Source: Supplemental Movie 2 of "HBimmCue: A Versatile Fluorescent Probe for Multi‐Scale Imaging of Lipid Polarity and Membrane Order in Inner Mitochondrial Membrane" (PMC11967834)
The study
The authors introduce HBimmCue, a positively charged, lipophilic near-infrared dye designed to label the inner mitochondrial membrane, and test how it behaves in living cells before using it in several cell types and mouse embryos.

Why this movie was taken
It is part of the basic characterisation of the dye. Living COS-7 cells are treated with 5 µM FCCP, an uncoupler that collapses the mitochondrial membrane potential. Left panel: HBimmCue, colour scale from black/blue through purple and orange to white. Right panel: TMRM, a commercial mitochondrial dye whose accumulation depends on membrane potential, colour scale from black through yellow to white. Both panels show the same field, and both scales show fluorescence intensity from 0 to 255 (not lifetime). The printed clock runs from 00:00 to 20:00, most likely minutes:seconds. The exact moment of FCCP addition and the length of the scale bar are not given.

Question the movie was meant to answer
How does the signal of each dye behave over time, in brightness and in location, in cells treated with FCCP?

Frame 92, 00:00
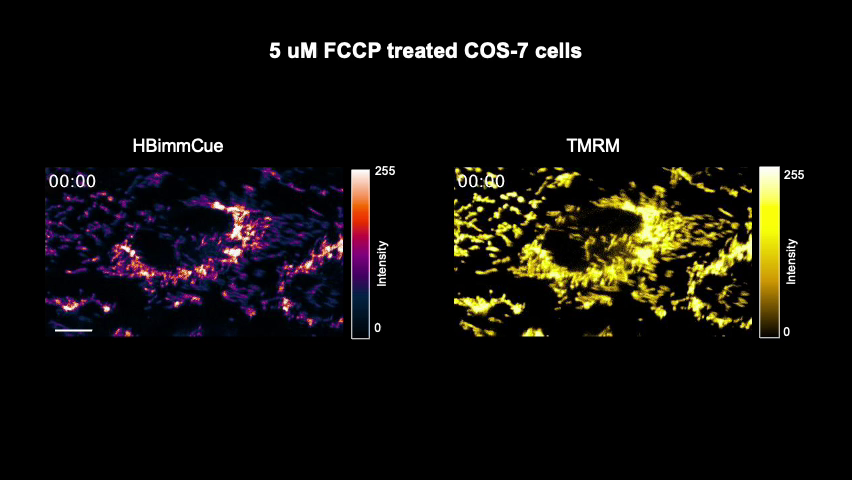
The mitochondria of these COS-7 cells still hold a membrane potential: TMRM is concentrated in them, near the top of its scale around the nuclear region, while the cytosol and the dark oval areas, probably nuclei, stay almost empty. Normally the respiratory chain pumps protons out of the matrix, leaving it strongly negative inside, and this voltage draws in the cationic TMRM. FCCP shuttles protons back across the inner membrane, so the voltage should collapse and TMRM should leak out. Because the time of addition is not given, this frame is either before FCCP or before it has taken full effect.

HBimmCue is also positively charged, but it is lipophilic and designed to sit in the inner membrane itself. The test is whether membrane binding holds it there once the voltage is gone. For now it marks largely the same organelles, though less evenly: the crowded perinuclear mitochondria are brightest and many peripheral ones are dim. That could reflect organelle density, dye loading or local membrane environment, and intensity alone cannot separate these.

Many mitochondria, especially toward the periphery, are short rods or rounded pieces. Uncoupling is known to promote fragmentation, but without an earlier frame this may simply be the cells' resting form.

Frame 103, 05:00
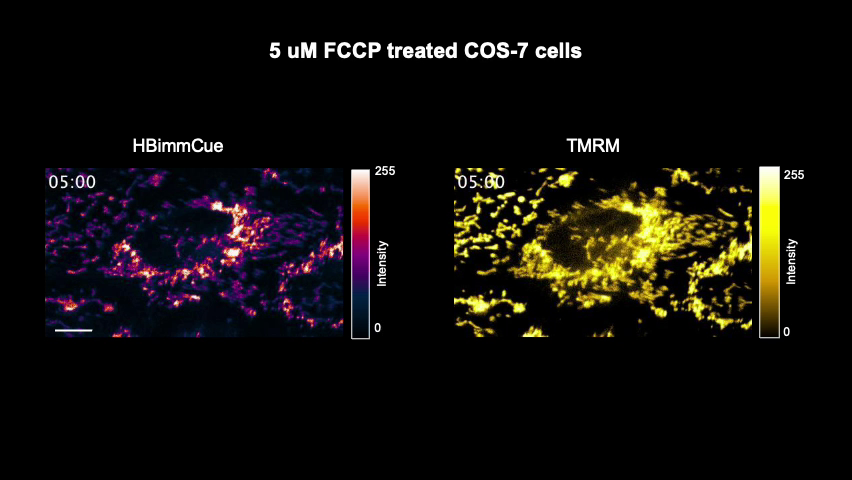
The mitochondria of the central cell are starting to lose their voltage: TMRM now forms a diffuse haze through its cytosol and over the probable nuclear areas, rising from almost nothing to about 5% of the scale. FCCP would do this: as protons re-enter the matrix, the inner membrane holds less TMRM and the freed cation spreads through the cell. The movie does not show FCCP acting, however, and light absorbed by TMRM can also depolarise mitochondria (PMC4244163). The loss is small so far, about 5% in the brightest perinuclear group and 15% in the cluster at the left end of the nucleus, though near-saturated display or unquenching of concentrated TMRM could hide some of it. The neighbours' cytosol stays dark, so cells may be depolarising at different rates.

HBimmCue remains on the same mitochondria. Its diffuse signal over the nucleus rises only slightly more than in cell-free areas, so little if any has been released, and its apparent brightening in the left neighbour is hardly larger than that background rise. This fits membrane binding, but with so much potential probably left, it is not yet a strong test.

The mitochondria shift a little but show no clear new fragmentation.

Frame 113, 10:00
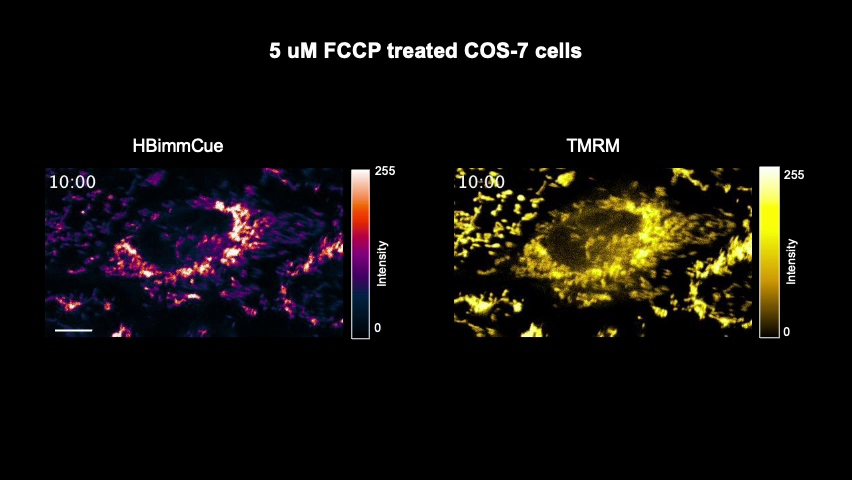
The central cell's mitochondria have lost more of their voltage. Since 00:00, TMRM has fallen by roughly a fifth in the dense perinuclear group and by about a third in the left cluster and in the thin arm extending away from the nucleus, while the haze over its cytosol and probable nucleus has thickened. Falling organelle signal alongside rising diffuse signal points to dye release rather than bleaching alone, as expected when FCCP carries protons back into the matrix. The neighbours still keep bright mitochondria in dark cytosol, so depolarisation is uneven between cells. They may differ in uncoupler uptake or in how hard respiration or reversed ATP synthase resists, or light may be adding to FCCP in the most sensitive cell.

HBimmCue stays on the central cell's perinuclear mitochondria at full brightness, which supports retention by membrane binding more strongly than before. It does not stay there exclusively, though: a diffuse HBimmCue patch beside the nucleus has nearly doubled, and a weak haze has appeared over the probable nucleus of this cell but not over that of the right neighbour. A small fraction may be moving to other membranes, or more mitochondria may lie just out of focus there. The arm and the left neighbour remain close to their 00:00 HBimmCue level.

The left neighbour's mitochondria keep much the same shapes, so there is no clear fragmentation.

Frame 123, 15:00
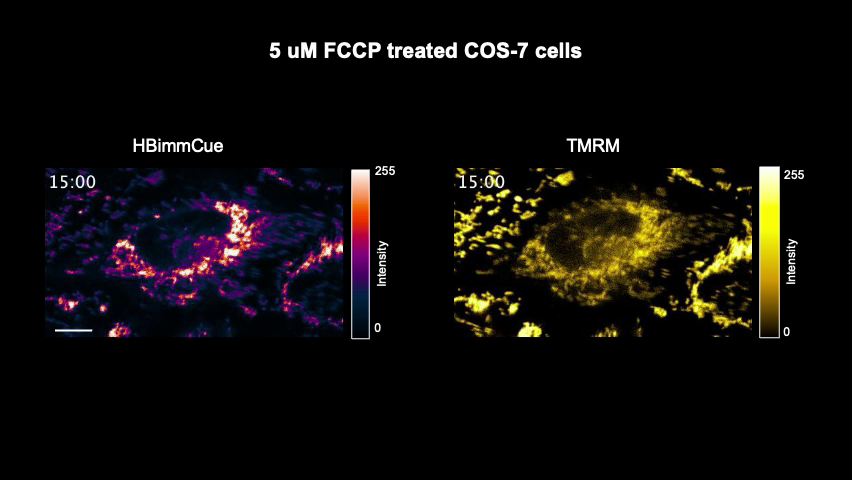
The central cell is now losing TMRM altogether, as well as releasing it from its mitochondria. Its mitochondria have dimmed to about half of their starting signal, and the haze over its probable nucleus, which thickened until 10:00, has fallen by about 40%. If FCCP keeps the inner membrane leaky to protons, the freed cation is not recaptured and probably crosses the plasma membrane into the medium. Bleaching may contribute, but the right neighbour's mitochondria have lost only about a tenth of their TMRM under the same illumination, so it is unlikely to explain most of the loss. Some TMRM still outlines the organelles, reflecting residual voltage or nonspecific binding.

HBimmCue stays near the top of its scale on the same cell's perinuclear mitochondria. This is the clearest separation of the dyes so far, and favours membrane binding as what holds HBimmCue there, though display saturation could hide a modest loss. The diffuse HBimmCue patch beside the nucleus has brightened further, to more than twice its 00:00 level, and the weak nuclear haze is still rising while the TMRM haze falls. This is therefore not TMRM light leaking into the other channel; dye moving to other membranes, or mitochondria out of focus, could explain it.

Some of the central cell's mitochondria below the nucleus now form curved, loop-like outlines, possibly an uncoupling-related shape change.

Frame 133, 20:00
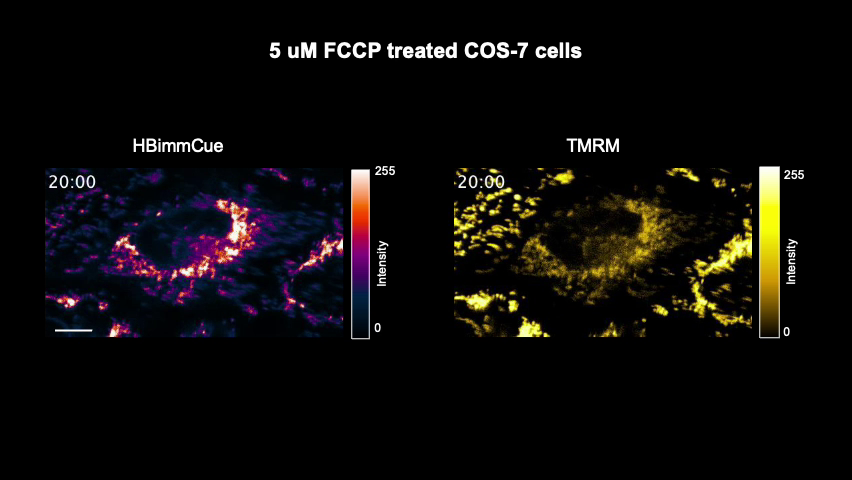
The central cell keeps losing TMRM, and its cytosolic pool is now draining. The haze has almost gone from most of its probable nucleus, its mitochondria are at about a third of their starting signal, and those in the arm have nearly vanished. With little voltage left to recapture the cation, it probably escapes across the plasma membrane, helped if FCCP depolarises that membrane too. The remaining TMRM still outlines perinuclear mitochondria, so residual potential or nonspecific binding persists.

HBimmCue stays bright on those same perinuclear mitochondria, and faint in the arm, supporting retention largely independent of voltage. Its diffuse patch beside the nucleus persists at more than twice the 00:00 level, while TMRM there has more than halved since 10:00. Display saturation still limits how precisely HBimmCue loss can be judged.

The neighbours differ: the right one keeps most of its mitochondrial TMRM, but the left one has drifted down by about a third since 00:00 with a much smaller fall in HBimmCue. No cytosolic haze appears in it, so slow depolarisation, bleaching and focus cannot be separated. Neither has discharged like the central cell, and why is unclear. In other cells FCCP lowers TMRM immediately (PMC4244163), so so slow and selective a loss leaves uneven FCCP exposure or added light stress as possibilities. The central cell's loops now look broken or faint, so they were not a lasting shape change.

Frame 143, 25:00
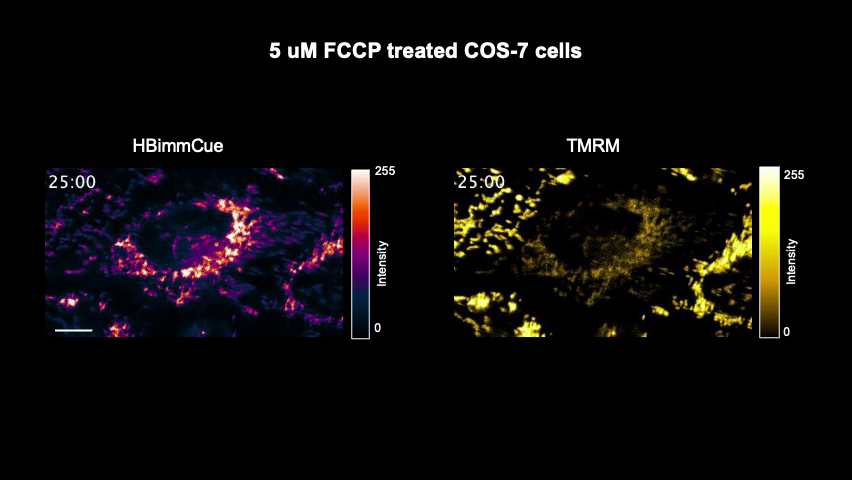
The central cell's mitochondria continue to lose TMRM without refilling the cytosol. The perinuclear organelles are dimmer again, most clearly in the cluster at the left end of the nucleus, and the nuclear area is almost empty. The released cation is therefore probably still leaving across the plasma membrane. A weak diffuse patch beside the nucleus persists in TMRM, at about half its 20:00 level, perhaps dye bound to other membranes or mitochondria out of focus.

HBimmCue still marks the perinuclear crescent strongly and hardly changes in the diffuse patch. The left cluster is only slightly weaker, by about 6%, which is too small to count as release. Some peripheral mitochondria, including in the left neighbour, have brightened. Slow redistribution of dye could do this, but a small focus shift is more likely because details look crisper in both channels.

The neighbours retain strong mitochondrial TMRM, so they are still polarised. Many of the left neighbour's mitochondria are seen as elongated or irregular pieces, so there is no lasting swelling or fragmentation.

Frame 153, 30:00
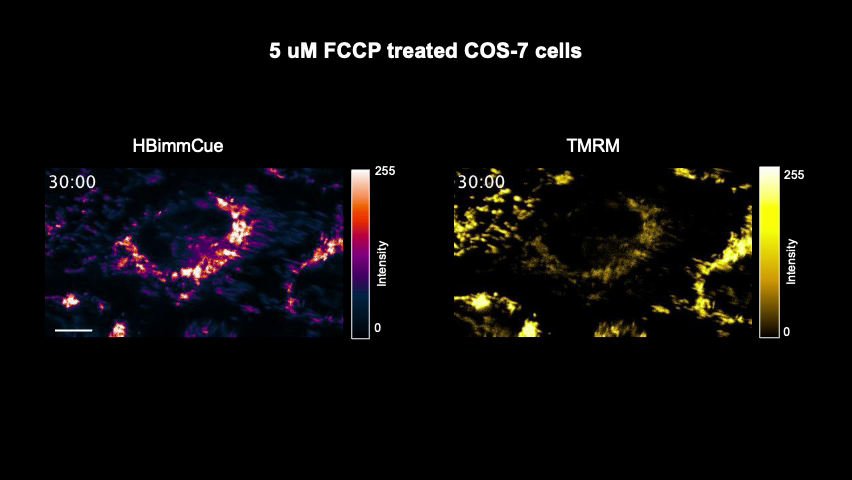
The central cell's mitochondria are still losing TMRM, but in smaller steps. The diffuse patch beside the nucleus has thinned again, the scattered organelles below it have faded, and the perinuclear crescent is about a fifth dimmer than at 25:00, at roughly 15% of its starting signal. With most of the free cation apparently gone, what remains is probably held by residual voltage or nonspecific binding, which intensity alone cannot separate. The extent of loss resembles that in HeLa cells, where 10 µM FCCP removed 98% of TMRM signal within 30 minutes (PMC10746544).

HBimmCue still marks that crescent near the top of its scale, and neither the left cluster nor the diffuse patch has clearly dimmed, so no rapid release is under way. Peripheral mitochondria have dimmed again in HBimmCue, and many look blurrier in both channels. This favours focus over slow redistribution as the explanation for their brightening at 25:00.

The left neighbour's TMRM is somewhat weaker, which could be early depolarisation, but the same blur could explain part of it. The right neighbour's mitochondria stay strongly loaded, so the uneven response persists.

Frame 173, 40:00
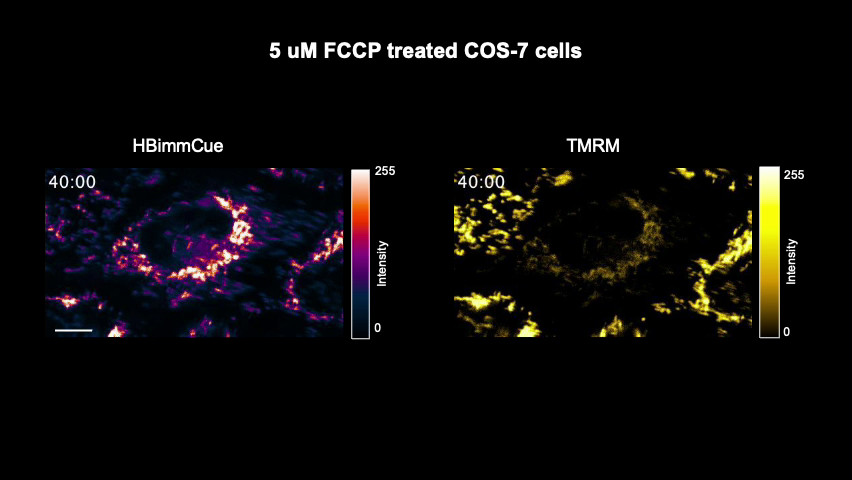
The central cell's mitochondria are still losing TMRM, slowly: over the last ten minutes the perinuclear crescent has dimmed by about a quarter, more at the left end of the nucleus, and the diffuse patch beside the nucleus has nearly gone. With no refilling of the cytosol, a small remaining pool is probably still leaving the cell, although bleaching could matter more now that the signal is so weak.

HBimmCue holds near the top of its scale in that crescent, so its retention by the membrane outlasts nearly all the voltage-dependent TMRM signal. The patch beside the nucleus also stays in HBimmCue although its TMRM has gone, so HBimmCue there no longer depends on voltage, whether it sits on depolarised mitochondria out of focus or on other membranes. In the left cluster it now marks more discrete, rounded mitochondria, possibly from uncoupling-related fragmentation, but detail is sharper in both channels, so better focus may simply reveal them.

The left neighbour's TMRM is brighter again at 40:00, together with a small rise in HBimmCue, so part of its weakness at 30:00 was focus. Both neighbours evidently still hold substantial potential.

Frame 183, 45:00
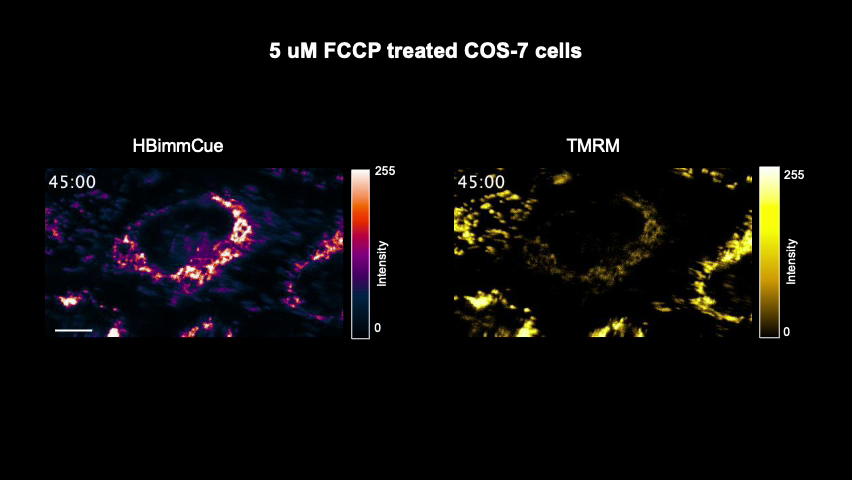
The central cell's mitochondria have little TMRM left to lose, and the decline has become very slow. The perinuclear crescent and left cluster are only marginally dimmer than at 40:00, the crescent now being at about a tenth of its 00:00 signal, and no haze returns to the cytosol or probable nucleus. The remaining signal, still on recognisable mitochondria, probably reflects a small residual voltage or nonspecific binding, with bleaching perhaps contributing to the slight fade.

HBimmCue remains near the top of its scale along the same crescent, so most of it evidently does not need the lost voltage to stay there. In the left cluster its brightest parts have dimmed, and the mitochondria outline a loop around a dark centre. A similar outline was already visible there at 25:00, so this is not new remodelling, and the rounded pieces at 40:00 were not clear evidence of progressive fragmentation.

The left neighbour's mitochondria are clearly weaker in TMRM and slightly weaker in HBimmCue, and many peripheral organelles of the central cell have faded too. A focus shift explains the shared part of this loss, but TMRM falls more, so some depolarisation or bleaching of the left neighbour is possible. The right neighbour keeps strong TMRM, so its mitochondria still appear well polarised.

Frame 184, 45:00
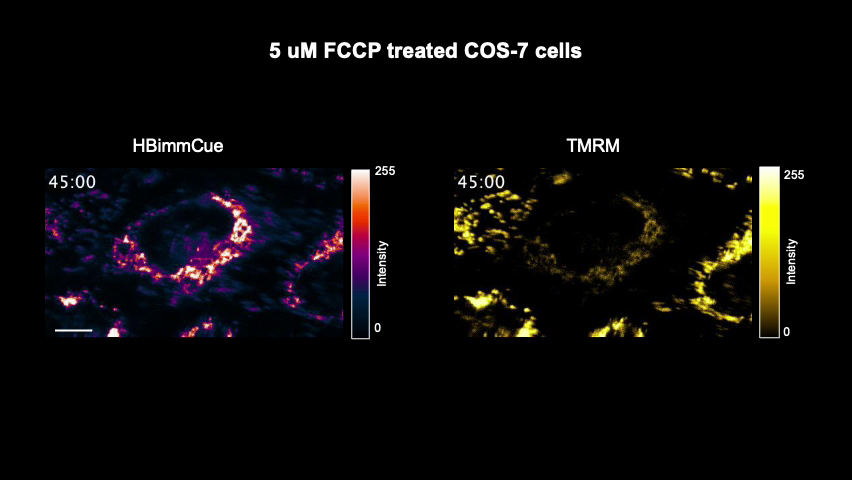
The cells show no new behaviour here: the clock still reads 45:00 and both dyes match the previous frame in detail, so this is almost certainly the same time point repeated. The match therefore cannot show that TMRM loss has reached a plateau or that HBimmCue has stopped changing.

The state at 45:00 stands. The central cell's mitochondria have lost most of their TMRM, and its cytosol and probable nucleus are nearly empty, consistent with a largely collapsed potential and dye lost from the cell. HBimmCue stays near the top of its scale on the same perinuclear mitochondria, so membrane binding probably holds most of it there, though display saturation could hide a partial loss. The neighbours' mitochondria still hold TMRM, so the response to FCCP remains uneven, for reasons these frames do not reveal.

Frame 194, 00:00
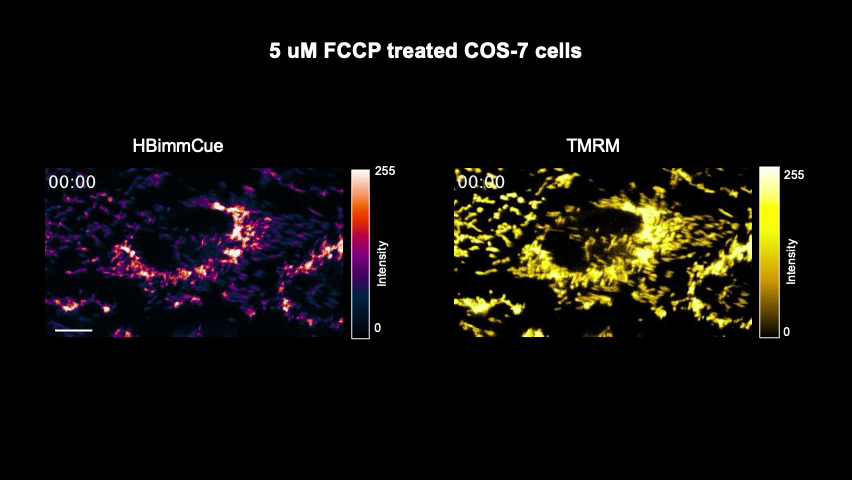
The mitochondria have not repolarised: the clock has jumped from 45:00 back to 00:00, with TMRM and the original organelle layout restored at once, so the movie has restarted.

The jump does put end and start side by side. The central cell's perinuclear mitochondria begin near the top of the TMRM scale and end at about a tenth of that, as expected once the voltage collapses. HBimmCue along the same crescent is as bright at 45:00 as at the start, or locally brighter, so most of it there does not need that voltage. The discrete mitochondria crossing the probable nuclear region give way to a diffuse HBimmCue patch about twice as bright as that area was at the start, with almost no TMRM in it; dye on other perinuclear membranes, or depolarised mitochondria out of focus, could produce this. The outer mitochondria lose about a third of their HBimmCue signal and more of their sharpness, so a focal shift probably contributes, with redistribution, bleaching or retraction also possible. Thin, radiating rods have given way to a more compact, looped crescent, possibly through uncoupling-related remodelling.

The neighbours also change: TMRM at 45:00 is about half its starting level in the left one and about two thirds in the right, while HBimmCue falls by only about a tenth and a quarter. Slow partial depolarisation therefore remains possible in the left neighbour especially, alongside bleaching and focus.

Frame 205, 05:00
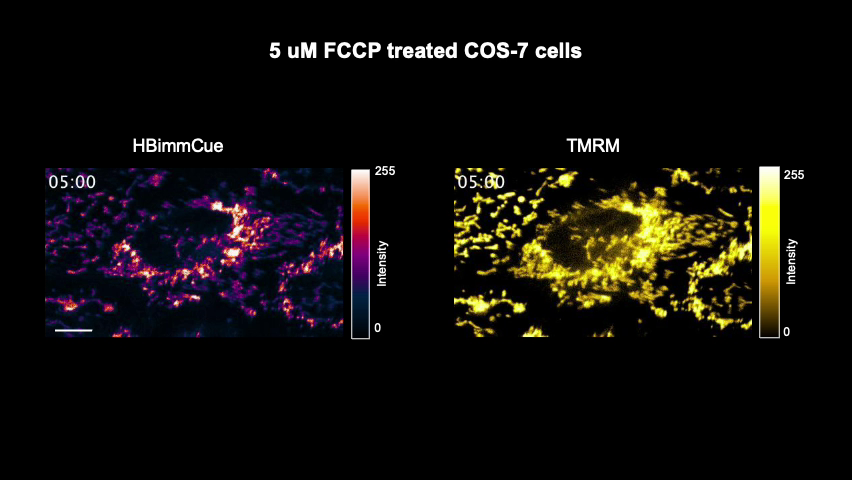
The central cell is losing mitochondrial voltage again only because the movie is replaying its first five minutes, so this is not a second response to FCCP. With the later course known, the TMRM haze over its cytosol and probable nucleus marks the first of two stages: mitochondria release the cation into the cell faster than the cell loses it, and only after about 10:00 does net loss across the plasma membrane drain that pool.

Release already looks uneven within this cell. TMRM has dulled in the mitochondrial cluster at the left end of the nucleus, while the dense group on the opposite side stays bright, though near-saturated display could hide its loss. HBimmCue keeps the same perinuclear pattern without comparable haze at this time, so most of it stays membrane-associated.

The left neighbour's mitochondria shift position but stay TMRM-bright in dark cytosol. Its few round mitochondria were already round at 00:00, so they do not report a response to FCCP.

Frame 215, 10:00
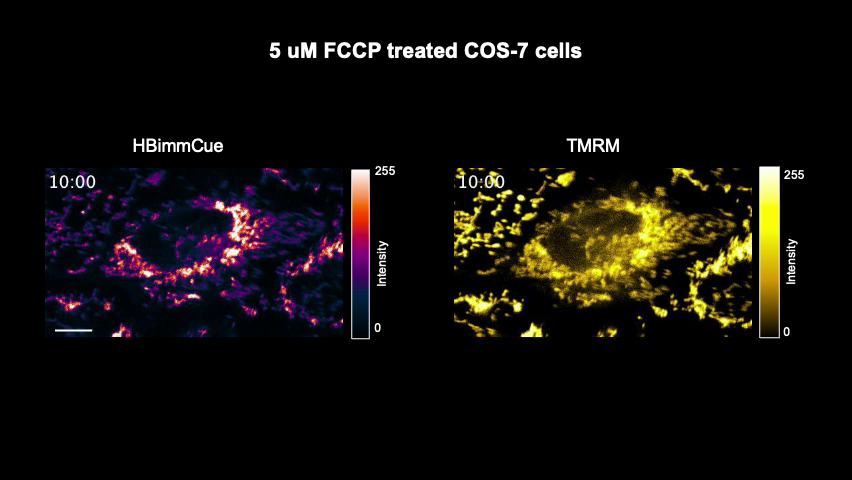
The central cell's mitochondria keep losing voltage, as in the first pass; this is the same recording replayed, not independent confirmation. Its cytosolic TMRM pool is near its peak. The haze has thickened over the cytosol and probable nucleus while the organelles dim, so the matrix-to-cytosol contrast that reports voltage is falling from both sides. The haze stays within this cell, suggesting its plasma membrane still slows the cation's escape, probably helped by its own potential.

The dense group opposite the left cluster, which looked spared at 05:00, has now dimmed too, so its lag was probably a delay or masked by near-saturated display. The arm shows the loss more clearly, with TMRM down by about a third: a row of short mitochondria along its lower edge, already separate at 05:00, fades together, which points to dye loss rather than breakage.

HBimmCue keeps the perinuclear mitochondria bright, with the left cluster slightly brighter than at 05:00 even as TMRM leaves it, which favours membrane retention. A diffuse HBimmCue patch beside the nucleus is growing at the same time, so a small part may be spreading to other membranes, unless those are mitochondria out of focus. The right neighbour's mitochondria remain TMRM-bright in dark cytosol.

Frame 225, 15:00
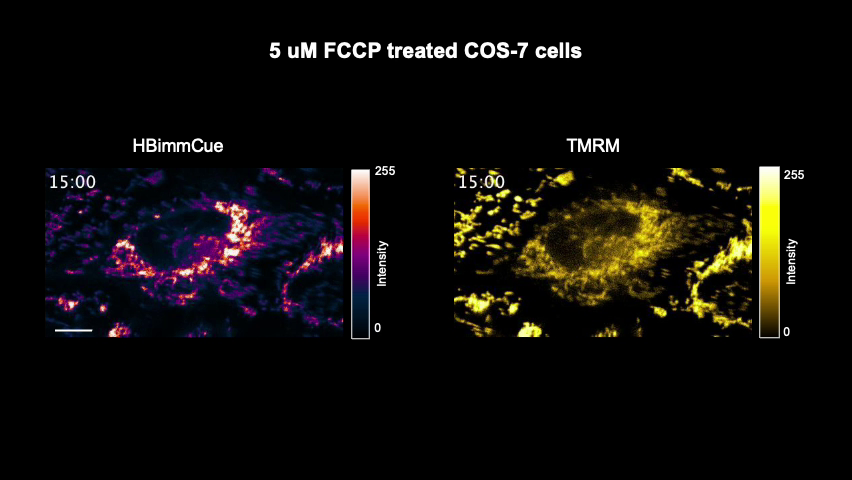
The central cell moves into the second stage, net TMRM loss. This is still the replay, so it adds detail rather than confirmation. Its mitochondria dim sharply around the whole nucleus and the haze over the probable nucleus falls with them, each by about 40%. Release from the organelles is therefore no longer refilling the cytosol as fast as the cation leaves, probably across the plasma membrane. Because organelles and haze fall in nearly the same proportion, the matrix-to-cytosol ratio is little changed, and this interval gives no clear sign of a further drop in mitochondrial voltage; loss of the cytosolic pool could draw both down together.

HBimmCue keeps the perinuclear crescent near the top of its scale. A patch beside the nucleus becomes clearly brighter in HBimmCue, by about a quarter since 10:00, while its TMRM falls. This suggests out-of-focus mitochondria or dye moving to other membranes, rather than a change in TMRM seen in both channels.

Below the nucleus, short bar-like mitochondria now appear as thin curved loops. Uncoupling can cause such remodelling, but a focus shift could also do this.

The left neighbour's mitochondria are slightly weaker in TMRM without a clear shape change, while the right neighbour's remain strongly loaded, so bleaching alone cannot explain the central cell's loss.

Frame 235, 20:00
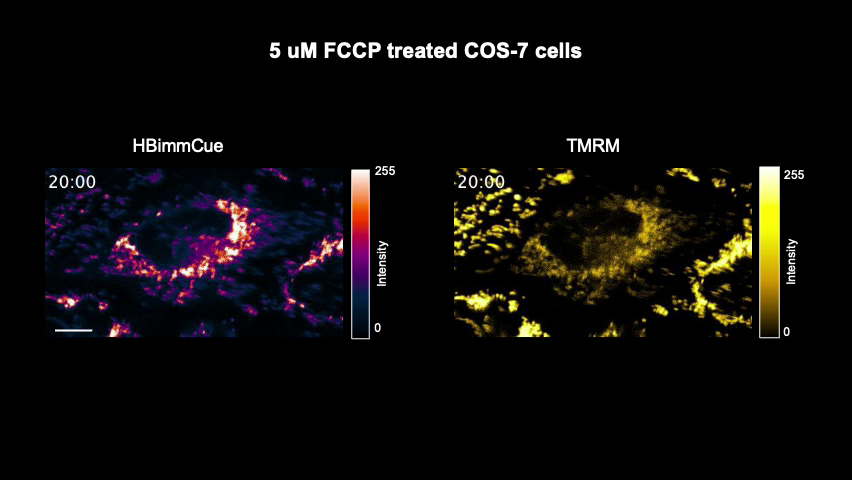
The central cell is now emptying TMRM from its cytosol and mitochondria together; this is still the replay. The haze drains almost completely from the probable nucleus, while mitochondria around it dim but stay recognisable. Because TMRM distributes between matrix and cytosol according to voltage, loss of the cytosolic pool, probably across the plasma membrane, would itself draw dye out of the mitochondria. Their dimming here therefore need not mean a further voltage drop, unlike the release before 10:00.

The patch beside the nucleus outlasts the nuclear haze in TMRM and stays at more than twice its 00:00 level in HBimmCue, which strengthens the case for mitochondria or other membranes there rather than free dye. HBimmCue stays near the top of its scale along the crescent, as expected if membrane binding holds it.

The loops below the nucleus break into faint pieces, so they were not a stable remodelled form. The left neighbour's mitochondria keep separate, TMRM-bright pieces in dark cytosol, but their total TMRM has not recovered from 15:00 and is about a third below 00:00. Slow depolarisation or bleaching could explain that; focus alone fits less well, because HBimmCue there has fallen much less.

